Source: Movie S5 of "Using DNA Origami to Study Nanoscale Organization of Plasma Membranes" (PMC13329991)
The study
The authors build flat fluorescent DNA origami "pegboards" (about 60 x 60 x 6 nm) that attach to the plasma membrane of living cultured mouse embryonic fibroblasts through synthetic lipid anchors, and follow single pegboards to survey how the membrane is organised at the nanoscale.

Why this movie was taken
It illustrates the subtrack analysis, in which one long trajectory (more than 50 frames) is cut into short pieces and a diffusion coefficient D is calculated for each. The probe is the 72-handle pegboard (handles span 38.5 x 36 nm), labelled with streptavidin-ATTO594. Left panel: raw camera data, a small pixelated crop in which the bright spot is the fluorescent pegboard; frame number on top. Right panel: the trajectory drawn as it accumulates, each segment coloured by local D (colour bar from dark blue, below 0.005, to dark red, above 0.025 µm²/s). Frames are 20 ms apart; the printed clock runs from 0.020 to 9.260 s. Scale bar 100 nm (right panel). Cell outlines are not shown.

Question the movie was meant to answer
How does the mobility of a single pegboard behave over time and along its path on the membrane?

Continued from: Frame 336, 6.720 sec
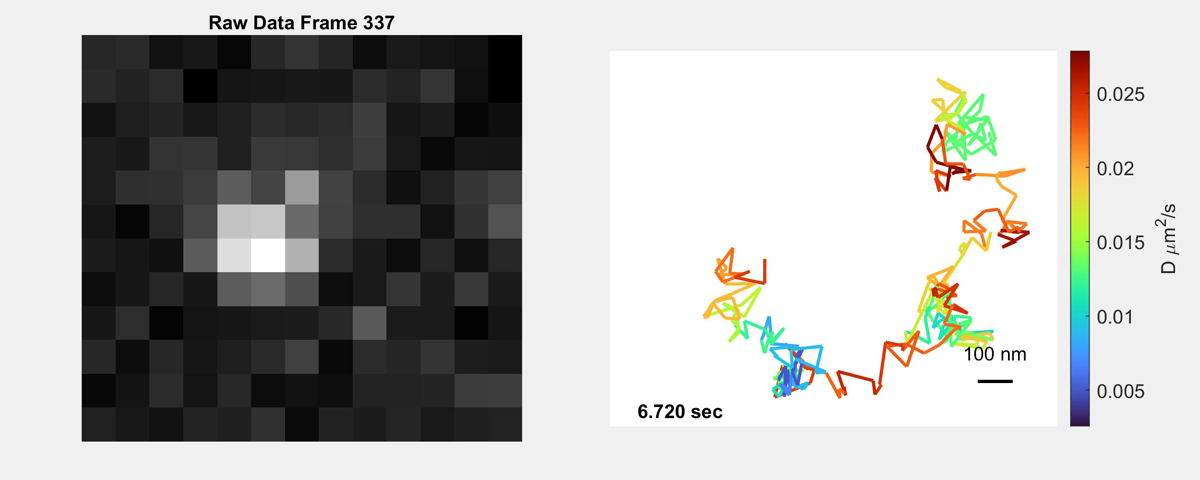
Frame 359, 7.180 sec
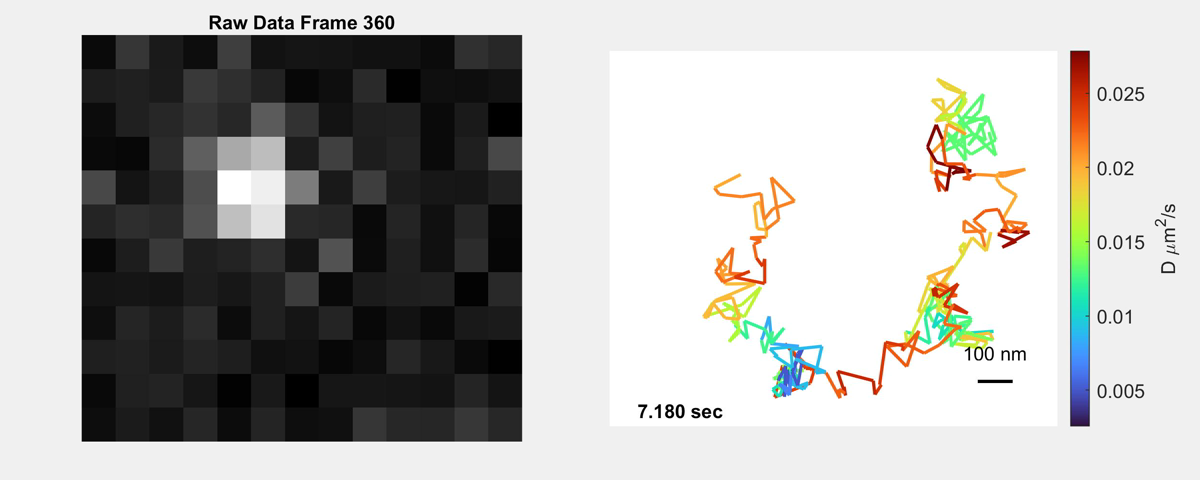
The pegboard keeps ranging freely and crosses more new membrane, now roughly 620 nm from the centre of the patch where it slowed most. Local D stops climbing, settling at about 0.020 to 0.023 µm²/s. It had reached similar values earlier at quite different places on the membrane. That recurrence fits a pegboard moving freely between episodes of hindrance, although values from 0.013 upward have also recurred at several places and may be chance samples of the same mobility. Its 20 ms steps, near 50 nm, are no longer than they were in the slow patch.

The pegboard lingers within a few tens of nanometres around 6.8 to 6.88 s, then moves on, loops and turns sideways. Its net shift of about 265 nm, shared by the fluorescent spot, is close to the 200 nm expected from free diffusion. The pause is too short to show trapping, and the late sideways step of about 80 nm is within the usual spread of steps.

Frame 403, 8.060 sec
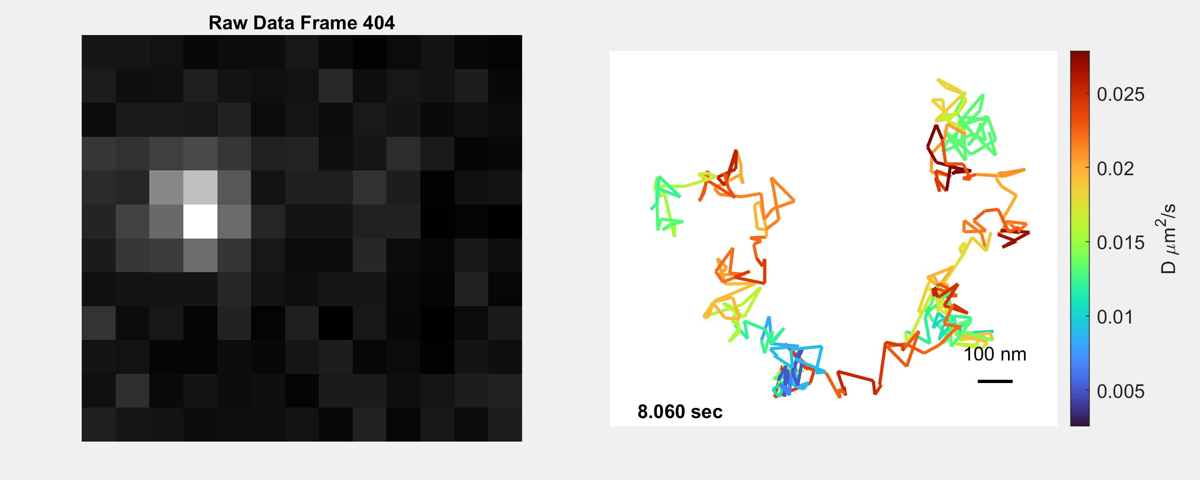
The pegboard moves onto new membrane as its local D falls by about half, but nothing yet shows it trapped. D rises to about 0.026 µm²/s at 7.28 s, is still 0.023 until 7.56 s, then drops to roughly 0.017 at 7.6 s and about 0.013 from 7.78 s on. Even as D falls, the pegboard covers about 210 nm between 7.62 and 7.76 s, about twice what free diffusion predicts, and the fluorescent spot shifts with it.

It then doubles back within roughly 90 by 160 nm, whereas free diffusion predicts about 125 nm, so no corral is needed. The D assigned here still averages in the run that brought it, so it probably overstates how far the pegboard is now ranging. Its steps remain close to 50 nm, which gives no sign of added drag. The pegboard has not crossed this membrane before, so a local obstacle cannot be separated from a temporary change, and a twofold drop could still be subtrack noise.

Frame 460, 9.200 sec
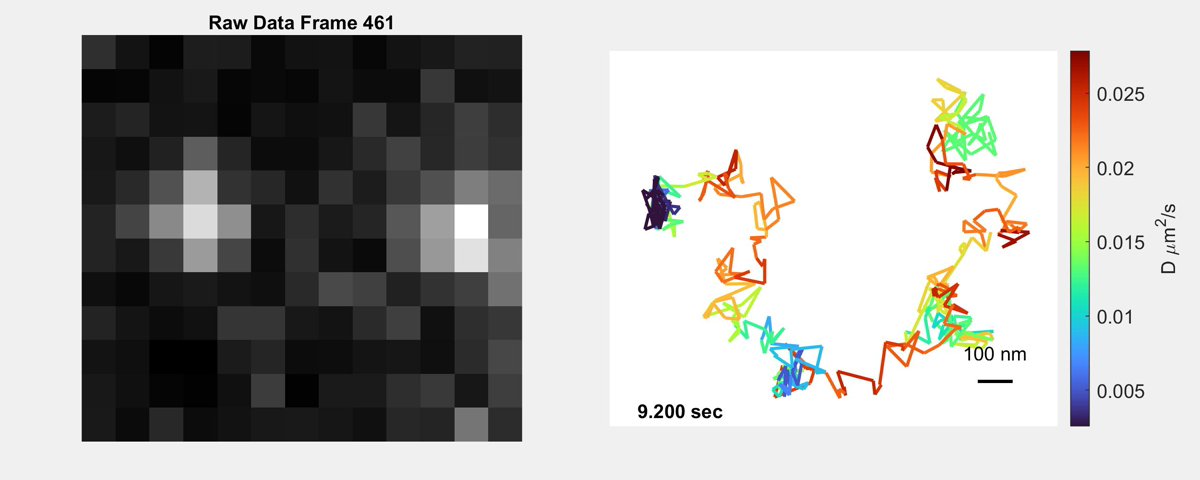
The pegboard is now held in place, in the longest and strongest confinement of the movie. Local D drops abruptly from about 0.014 to 0.004 µm²/s at 8.180 s, lifts to 0.006 from 8.28 to 8.36 s, then sinks to about 0.003 and stays there from 8.58 s. The last plateau is probably one value for the final subtrack. Since about 7.76 s the pegboard has retraced a patch of roughly 110 by 160 nm, whereas free diffusion at 0.013 would have carried it about 270 nm. Few tracks of constant mobility would stay so confined, so noise is an unlikely cause.

The abrupt fall at 8.180 s comes about as the run that brought it here leaves the averaging, so it does not date a new contact. Steps stay near 50 nm, somewhat more than a pegboard dragged down to 0.003 should make, but they reverse and the spread levels off within about 40 to 60 ms. That favours rattling inside a tight picket corral or on a flexible tether over heavy drag, although unmeasured localization error could supply much of the jitter. In other cells, cage-like zones hold membrane proteins for hundreds of milliseconds to seconds [PMC5057110].

Other emitters come and go between 8.18 and 9.200 s, none fitted closer than about 0.9 µm.

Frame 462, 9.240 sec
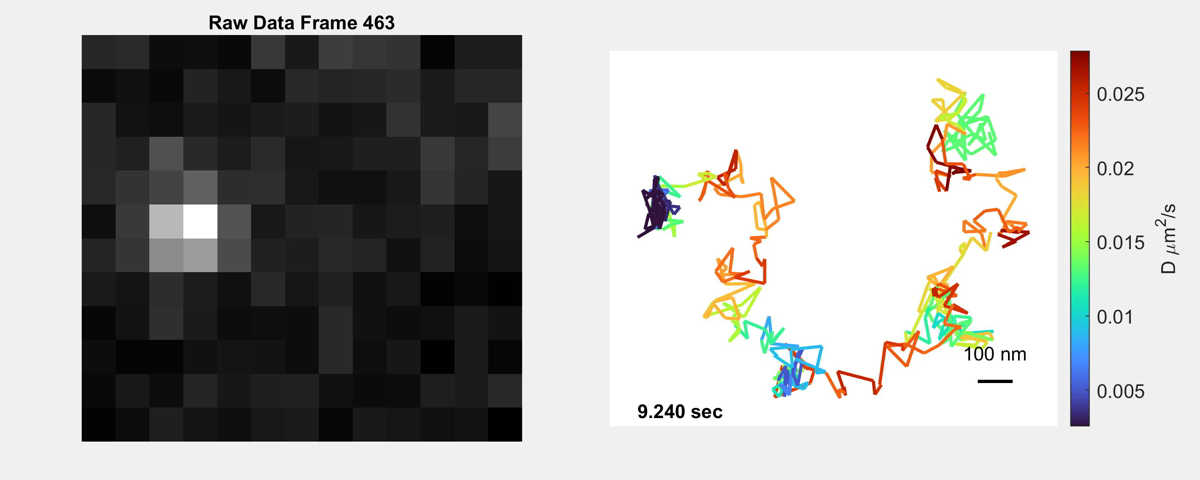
The pegboard is still held, but its newest step, about 60 nm, takes it roughly 30 nm beyond the outline of the patch it has been retracing. The fluorescent spot moves the same way, so some of this displacement is probably real. The assigned D of about 0.003 µm²/s predicts steps under 20 nm, yet steps near 50 nm have been usual throughout the patch, so this one is not exceptional in size. It could be chance localization error, stretch around a flexible anchor or protein contact, a push at a yielding corral edge, or the first step of an escape. One step cannot separate these, and since D comes from a whole subtrack it would hardly register a fresh release.

The second emitter shifts by roughly 370 to 400 nm in one 20 ms frame, dims, and is gone by 9.240 s. That is far faster than the tracked pegboard ever moves, so it was probably a particle or label only loosely attached, or passing in solution. At about 1.3 to 1.4 µm it never comes near the pegboard and is too far away to have biased its position.

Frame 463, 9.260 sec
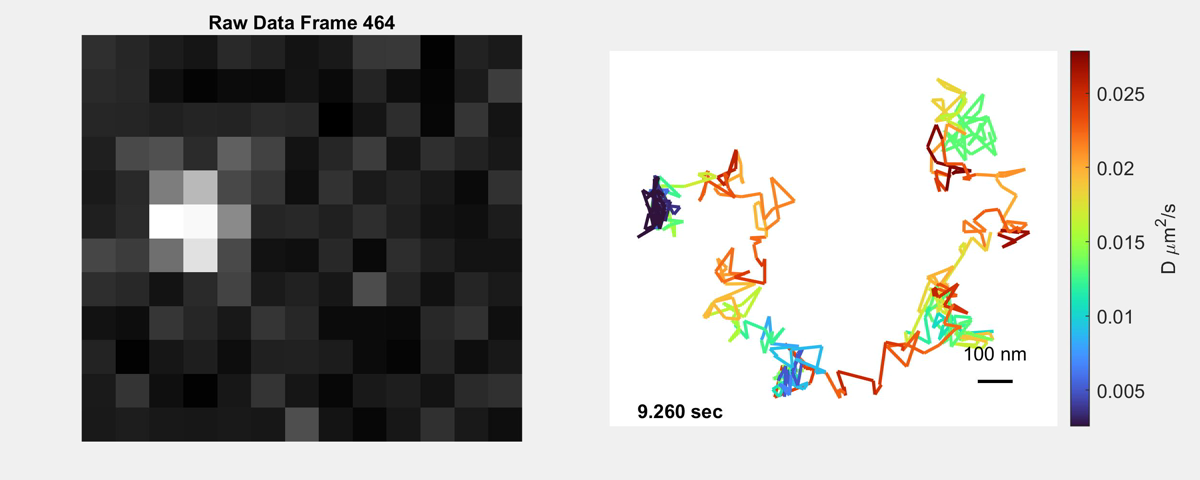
The pegboard remains confined as the movie ends, and its latest excursion has not become an escape. The path goes no farther beyond the patch: it and the fluorescent spot shift back toward it by about 20 to 30 nm in 20 ms, still just outside its former outline. Of the options I left open at 9.240 s, this leans toward localization error, stretch around a flexible contact or a yielding corral edge over release, though one frame is little to go on.

Over 9 s, this one pegboard's local D ranged from about 0.028 to 0.003 µm²/s, while its 20 ms steps stayed close to 50 to 60 nm for most of the record. What varied was mainly whether steps added up or cancelled. Its net path is largely explained by random diffusion, interrupted by two stays in compact patches. The pegboard left the first, and the second is cut off by the end of the record. Corrals, flexible tethers or sticky contacts would suit this better than simple changes in drag, but with neither actin nor proteins labelled, one trajectory cannot say which, and most twofold changes may be subtrack noise.

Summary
A DNA origami pegboard held by synthetic lipid anchors diffuses on a living fibroblast's plasma membrane. Engaged anchors, crowding, protein contacts and actin-linked barriers could all affect its mobility, and none is labelled. It first tangles locally (D about 0.013 µm²/s to 0.56 s), then ranges wider, with D near 0.028 at 1.2–1.36 s. D falls to about 0.011 near 3.0 s, varies between 0.012 and 0.019, and rises with a long run (3.98–4.76 s, D 0.022–0.026). The pegboard then stays about a second in a patch roughly 100 nm across, where D reaches 0.005 (5.18–5.46 s). It leaves at 5.72 s, and D recovers to 0.024 by 6.7 s, staying mostly high until about 7.56 s. From about 7.76 s it occupies a second patch of roughly 110 by 160 nm. D falls from 0.014 to 0.004 at 8.18 s and to 0.003 by 8.58 s, and the pegboard is still held, apart from a last small excursion, when the record ends at 9.26 s. Throughout, its 20 ms steps stay near 50–60 nm (slightly larger in the first half second), whatever the local D. Its net displacement of about 1.06 µm is close to the 0.8 µm expected from free diffusion.

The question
The movie answers this partly. The assigned D spans about tenfold, from 0.028 to 0.003. It updates every 100 ms but behaves like an estimate over about 1 s of motion, so a single value can range from roughly 0.008 to 0.028 by chance at constant mobility. The intermediate phases therefore need no explanation. The final confinement is the strongest evidence for a real change: a constant-mobility track would reach so low a D in only about 1–10% of cases. The 5.2 s low alone is not rare, perhaps one track in three to ten, but both lows together would be under about 2%. The low values reflect steps that cancel within compact patches more than shorter steps. Along the path, the lowest D coincides with such patches and the high D with stretches over new membrane, but one-second averaging prevents a fine map of fast and slow membrane, and one trajectory cannot identify the cause or show what is typical.

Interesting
1. Both strong slowdowns occupy patches about 100–150 nm across in which the pegboard keeps making ordinary-sized steps. Rattling in an actin-picket corral, or on a flexible tether to a protein, endocytic pit or caveola, would do this; heavy drag should shorten the steps. In other cells, lipid compartments of 100–110 nm have been reported, but with confinement of only about 10 ms [PMC12597221], far shorter than here. I am fairly confident of the final confinement, less of the first, and not of either cause. Localization error could supply much of the jitter. Tracking pegboards fixed to glass, co-imaging actin, clathrin and caveolin, and perturbing actin would help separate these.

2. Bright particles repeatedly cross the field, moving several hundred nanometres in 20 ms before vanishing. They are probably pegboards or labels in solution that touch the cell without anchoring. At 3.60 s one probably pulled the track toward it and created its longest step. My confidence is moderate. Washing out unbound probe, or adding pegboards without lipid anchors, would test it.

3. The path curves around a central region several hundred nanometres wide that the pegboard never enters. An excluded or crowded membrane region is possible, but a random walk could easily do this. My confidence is very low. Mapping many pegboards on the same cell would show whether others enter.

